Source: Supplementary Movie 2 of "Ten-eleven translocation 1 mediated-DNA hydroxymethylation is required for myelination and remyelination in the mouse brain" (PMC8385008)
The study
The authors delete Tet1 in the mouse oligodendrocyte lineage (Tet1 flox/flox; Olig1-Cre, called Tet1 cKO) and examine oligodendrocyte development, myelination and calcium signalling. Oligodendrocyte precursor cells (OPCs) are isolated from postnatal day 6 cortex by immunopanning and cultured.

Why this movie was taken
It is the mutant half of a pair; Supplementary Movie 1 shows control OPCs. Cultured Tet1 cKO OPCs are loaded with the calcium indicator Fluo4 (green, brighter when intracellular calcium rises) and given ATP (100 µM), which can release calcium from internal stores or trigger calcium entry from outside. For this test the text says calcium-free solution was used when loading Fluo4. Single panel, confocal microscope; the printed label reads "Tet1 cKO" at the start and "Tet1 cKO +ATP" by the end. The methods give a 180 s recording with ATP added 30 s after the first image; no clock or scale bar is visible in the first and last frames, and the exact frame interval is unclear.

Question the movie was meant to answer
Does Fluo4 fluorescence in Tet1 cKO OPCs change when ATP is added, and if so, in which cells, when and by how much?

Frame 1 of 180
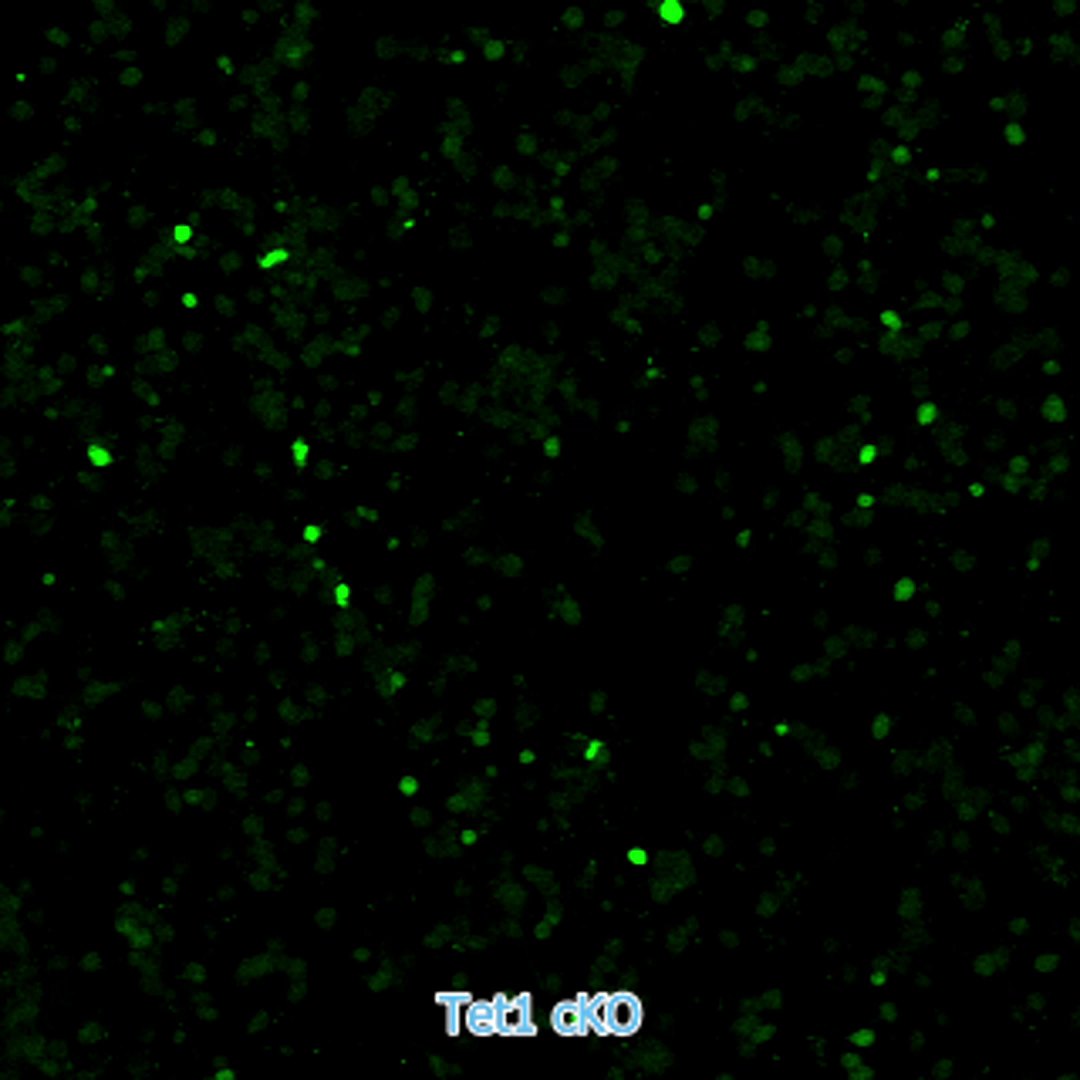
Oligodendrocyte precursors lacking TET1 are sitting unstimulated, most of them at low resting calcium. In OPCs generally, pumps keep cytosolic calcium near 100 nM by sending it into the endoplasmic reticulum or out of the cell. Extracellular ATP can raise it by two routes: P2Y receptors signal through Gq and phospholipase C to make IP3, which opens IP3 receptors on the ER, while P2X channels admit calcium from outside. If the bath is still calcium-free, as the loading solution was, a rise after ATP would come mainly from the stores. The test therefore asks whether cells without TET1, which hydroxymethylates DNA and so influences gene expression, still have a working receptor-to-store pathway.

At this pre-ATP baseline, hundreds of cell bodies, single or in clusters, carry faint Fluo4 signal, and their thin processes are barely detectable. A few dozen scattered cells are much brighter, some small and compact. These could be spontaneously active, but stressed or dying cells with poor calcium control, or cells that took up more dye, would look the same, because Fluo4 brightness depends on dye load as well as calcium. One frame cannot separate these, so each cell's own baseline is the reference for any ATP response.

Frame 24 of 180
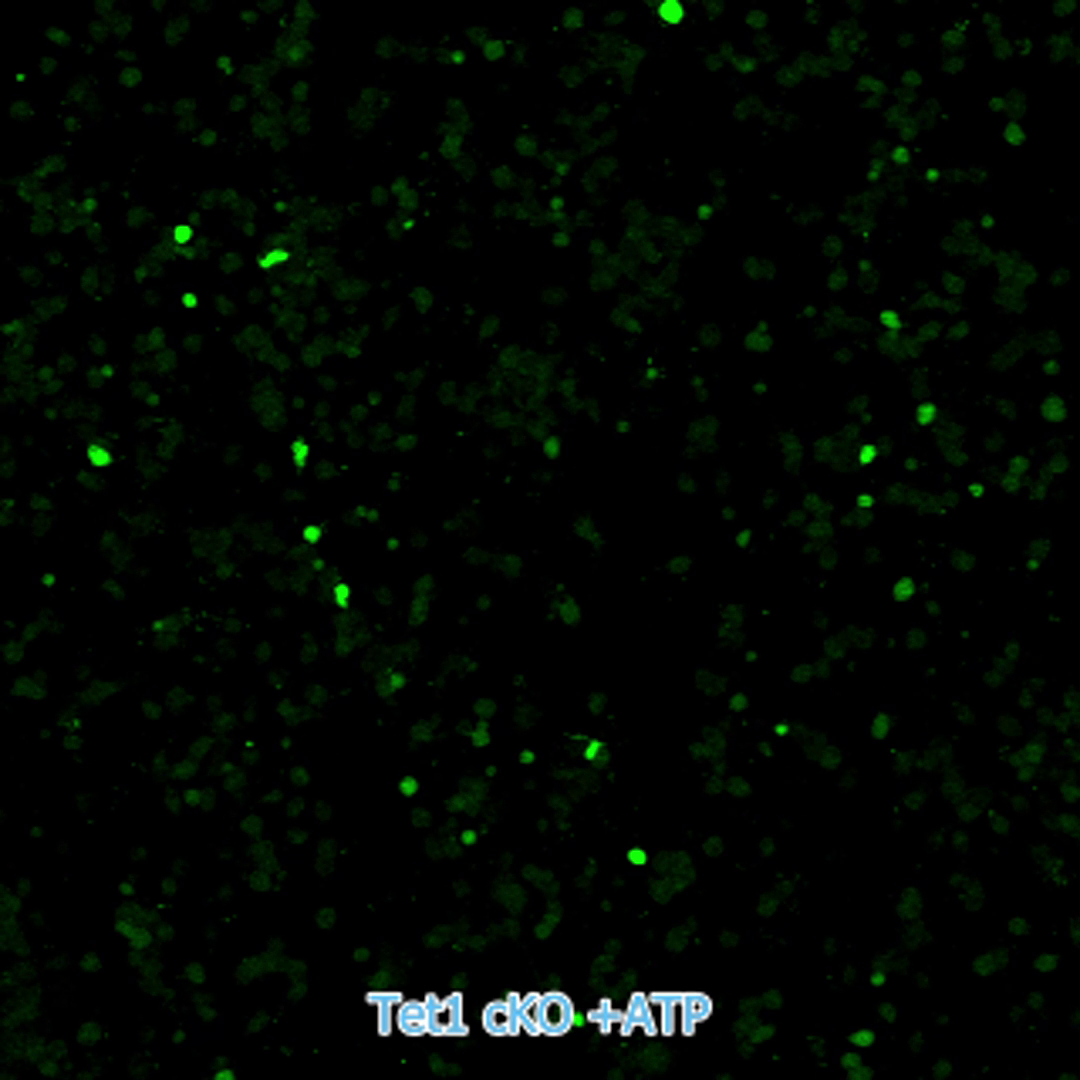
The mutant precursors hold their calcium steady through the baseline, and the printed change to +ATP brings no response with it. Dim and bright cells alike keep nearly the same Fluo4 level, with no new cells lighting up and no wave passing between neighbours.

The brightest cells stay bright without flickering. That weakens the idea that they were firing brief spontaneous transients and favours sustained high calcium, as in stressed cells, or simply heavier dye loading.

This quiet is not a failed response. The label changes at frame 21, but a 180 s recording in 180 frames, with ATP added at 30 s, would put the real addition near frame 30, so these cells are probably still unstimulated. In many cell types, P2Y receptors then need up to several seconds to build enough IP3 to open the ER stores. If the pathway works, many dim cells should brighten after the addition.

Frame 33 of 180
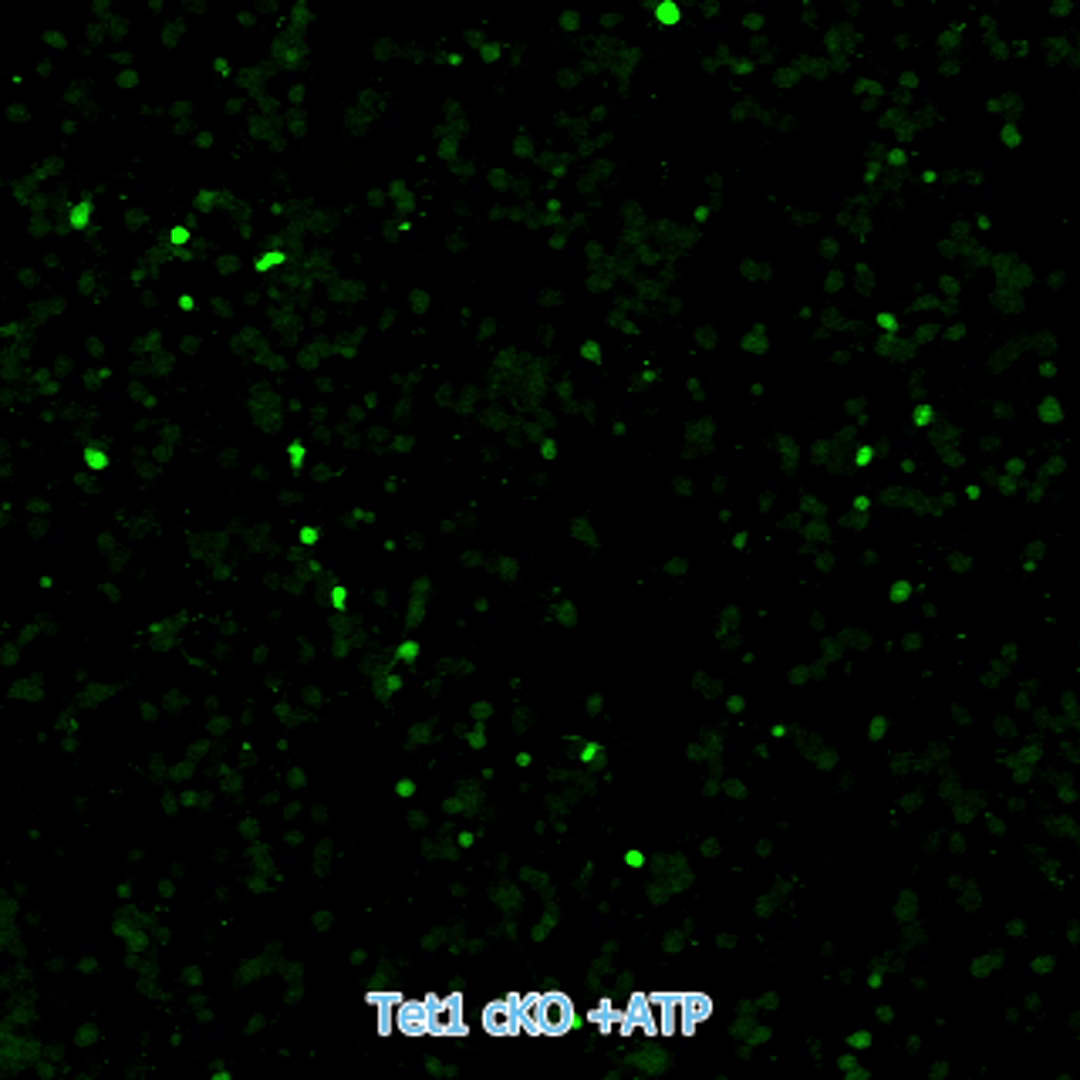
A few mutant precursors have now raised their calcium, the first sign of a response, while the great majority stay at rest. At least three previously dim, well-separated cell bodies brighten clearly, all between frames 31 and 33. Their neighbours keep their baseline, so this looks like individual cells responding, not a wave passing between them.

The whole field shifts slightly and lastingly at frames 30–31, probably as solution was added. With 180 frames for a 180 s recording, that matches ATP at 30 s, so the printed label simply leads the addition.

A lag of only a few frames fits P2Y receptors and IP3 opening ER stores, or P2X entry if the bath contains calcium. In other work on optic-nerve OPCs, ATP acts mainly through P2Y1, with P2X7 contributing at high ATP (PMC7872961). Being the first could reflect more receptors or earlier contact with ATP. Mechanical disturbance from the addition, or a slight focus change, could also contribute. The already bright cells hold steady, as expected if their signal is not receptor-driven.

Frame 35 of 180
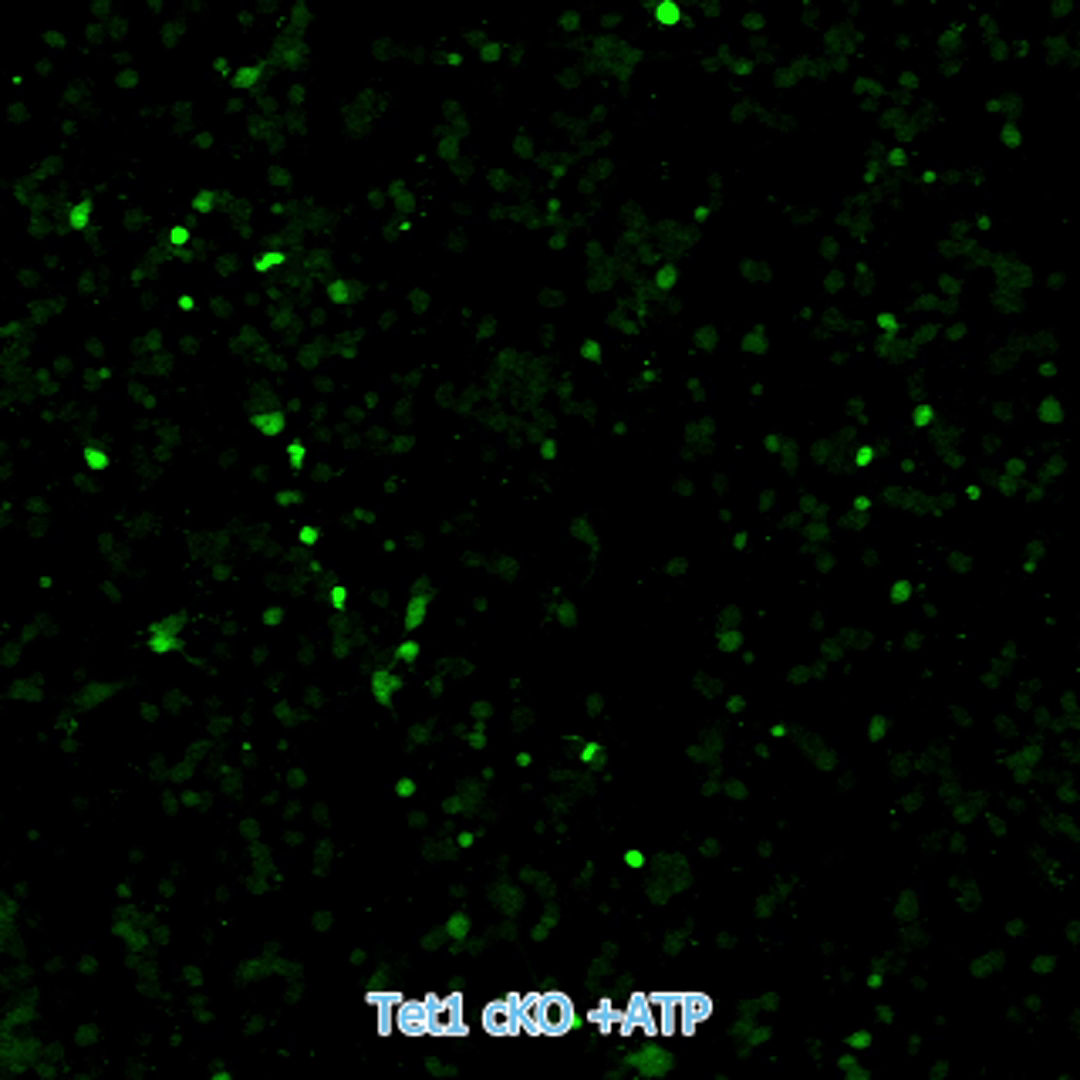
The calcium response is now recruiting more mutant precursors one by one. About sixteen previously dim cells have raised their calcium well above their own baseline within two frames, so loss of TET1 has not abolished the response in these cells. Some rise by frame 34 and others only by frame 35, and responders are scattered among neighbours that stay at rest, with about three quarters of them in the left half of the field. Uneven ATP arrival or differing receptor and store levels could explain this stagger better than a wave relayed between cells.

Several responders have larger bodies, and a few have visible processes. In a process-bearing pair at lower left, one body is bright by frame 34 while the body touching it has only begun to rise at frame 35. In the upper left, another cell lights up fully while the cell pressed against it stays dark, so contact alone does not pass the signal on.

Steady brightness in the neighbours and already bright cells makes a focus change an unlikely explanation. Most cells remain unresponsive so far; without the control movie, that cannot be called a defect.

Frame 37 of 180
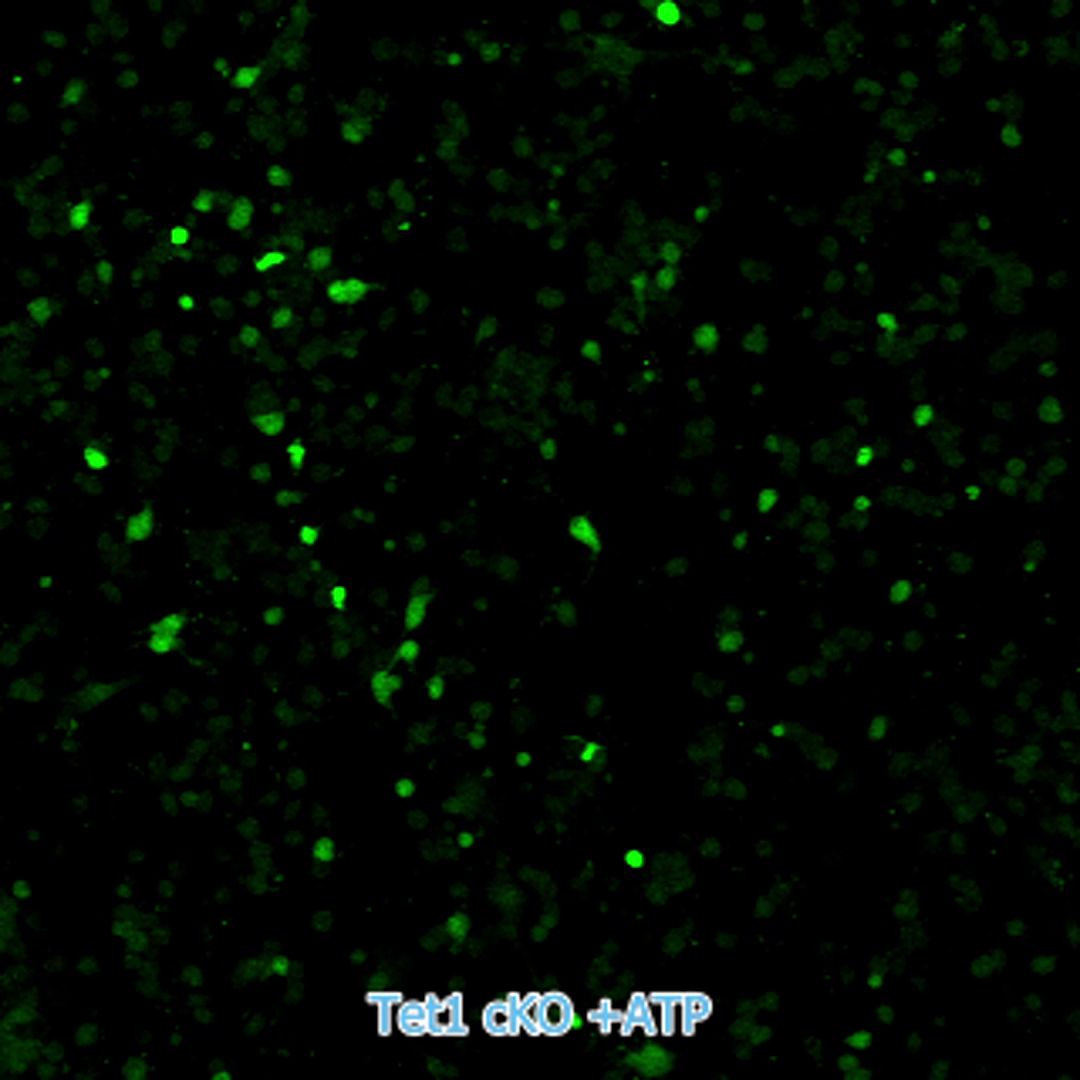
Recruitment is speeding up: about twenty-five more mutant precursors raise their calcium by frame 37, most of them in the final frame. They are densest in the upper left but now also appear near the centre, lower left and right of centre. Distant cells join together while many cells between them stay at rest. This further favours direct, cell-by-cell ATP responses with different delays over a relay between neighbours.

The rise is fast in most of these cells. One body on the left goes from rest to bright in a single frame, while an elongated central cell climbs over two. Such a steep onset fits IP3 receptors whose opening is promoted by the calcium they release, though P2X entry is not excluded. A process-bearing body in the upper left brightens on one side first, and its other half and process follow at frame 37, which looks like two touching cells firing a frame or two apart.

Most earlier responders remain elevated, so release or entry still outpaces clearance. Most cells in the field have not yet responded.

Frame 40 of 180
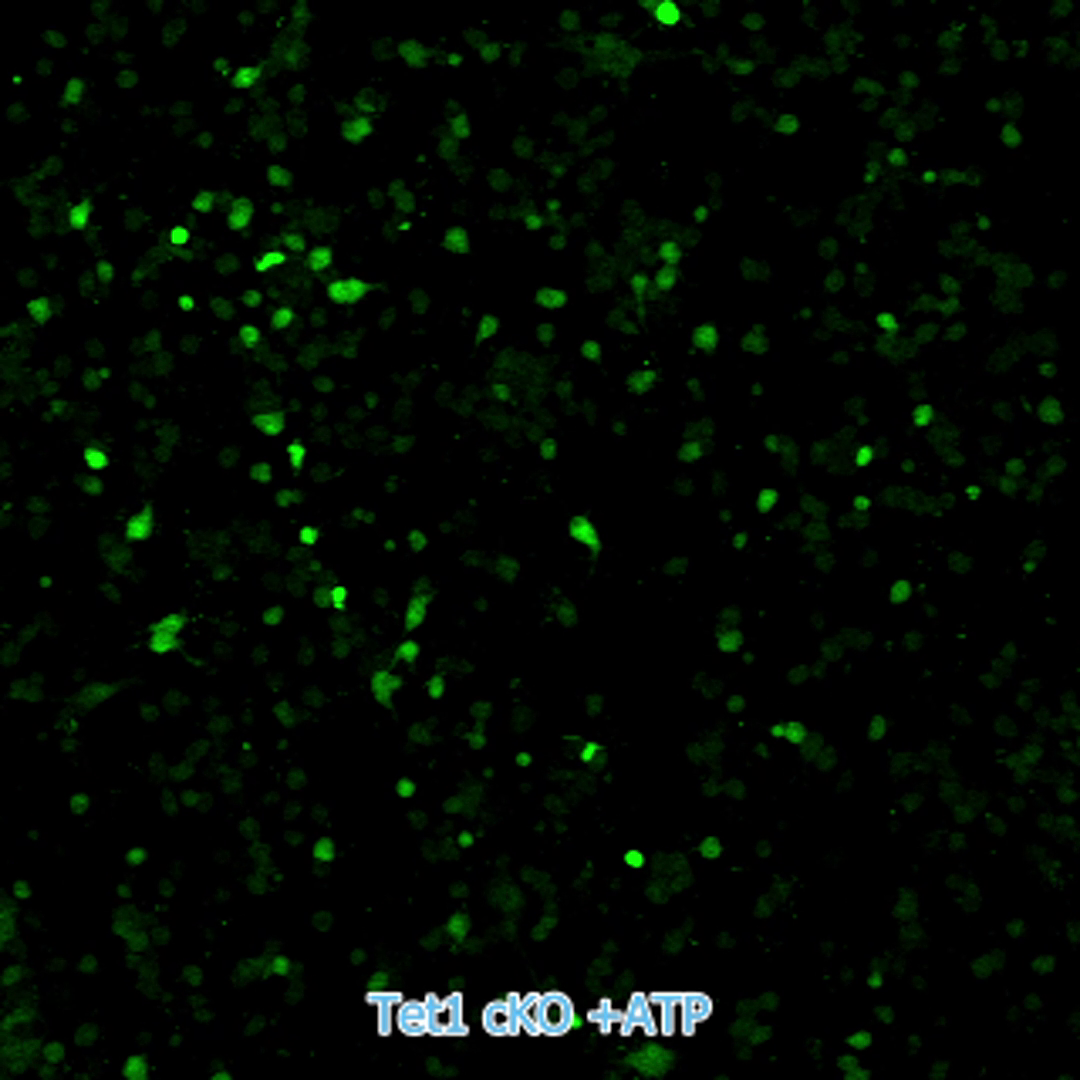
More mutant precursors are still joining the calcium response, about twenty-five over these three frames. They now include cells in the upper centre, a few right of centre and several in the lower left. Late responders in the lower left, where others rose earlier, argue against a clean ATP front sweeping across the dish and favour delays set partly by each cell's receptors and stores. In the central cluster, one cell rises from frame 38 while the cells touching it stay at rest, again speaking against a relay.

Not every onset is steep: an oval upper-central cell and a tapered neighbour climb over two or three frames. Slower IP3 build-up or weaker receptor drive could explain this. Many newcomers look dimmer than the strongest early responders, but dye load could contribute.

Most early responders remain elevated, with no clear general recovery yet. Most cells remain near baseline.

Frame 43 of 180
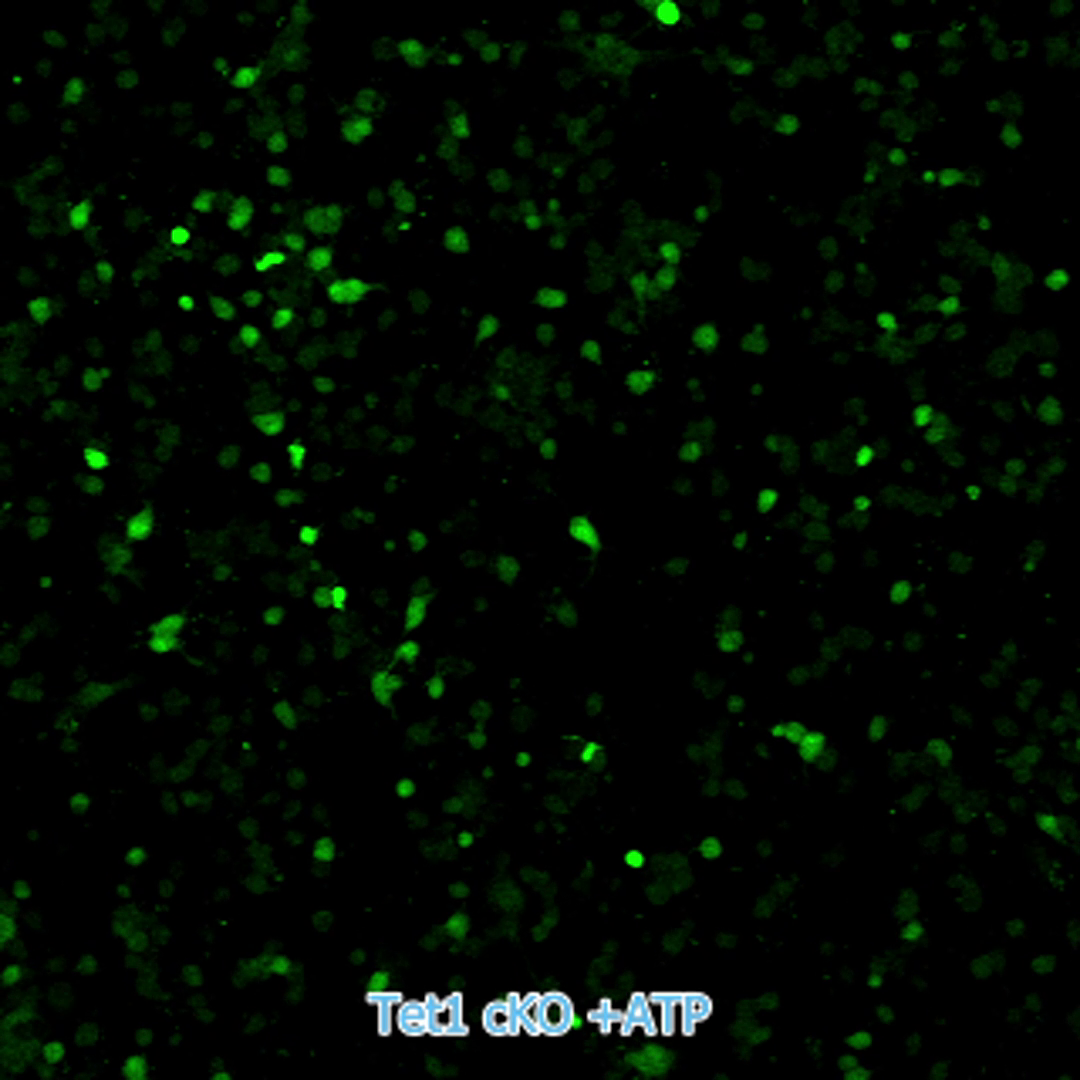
The calcium response is now spreading more evenly through the mutant precursors. About twenty cells join, split nearly equally between the two halves of the field, whereas roughly seven in ten of the earlier responders lay on the left. Newcomers include one at the far right edge, one in the right-hand cluster and several lower right, with a few late responders in the upper left among cells that rose earlier. The later start on the right makes uneven ATP arrival a likely contributor to the delays, with receptor and store differences adding scatter within each region.

Two newcomers touch cells that were already bright: one joins a bright pair low on the right by frame 42, and the other brightens over frames 42–43. A local relay is possible there, but similar ATP exposure would look the same, and distant isolated cells rise too.

Onsets still vary, with the edge cell jumping in one frame and the cluster cell climbing over about two. Most earlier responders stay elevated, so clearance has not yet overtaken release or entry. Many cells remain at rest.

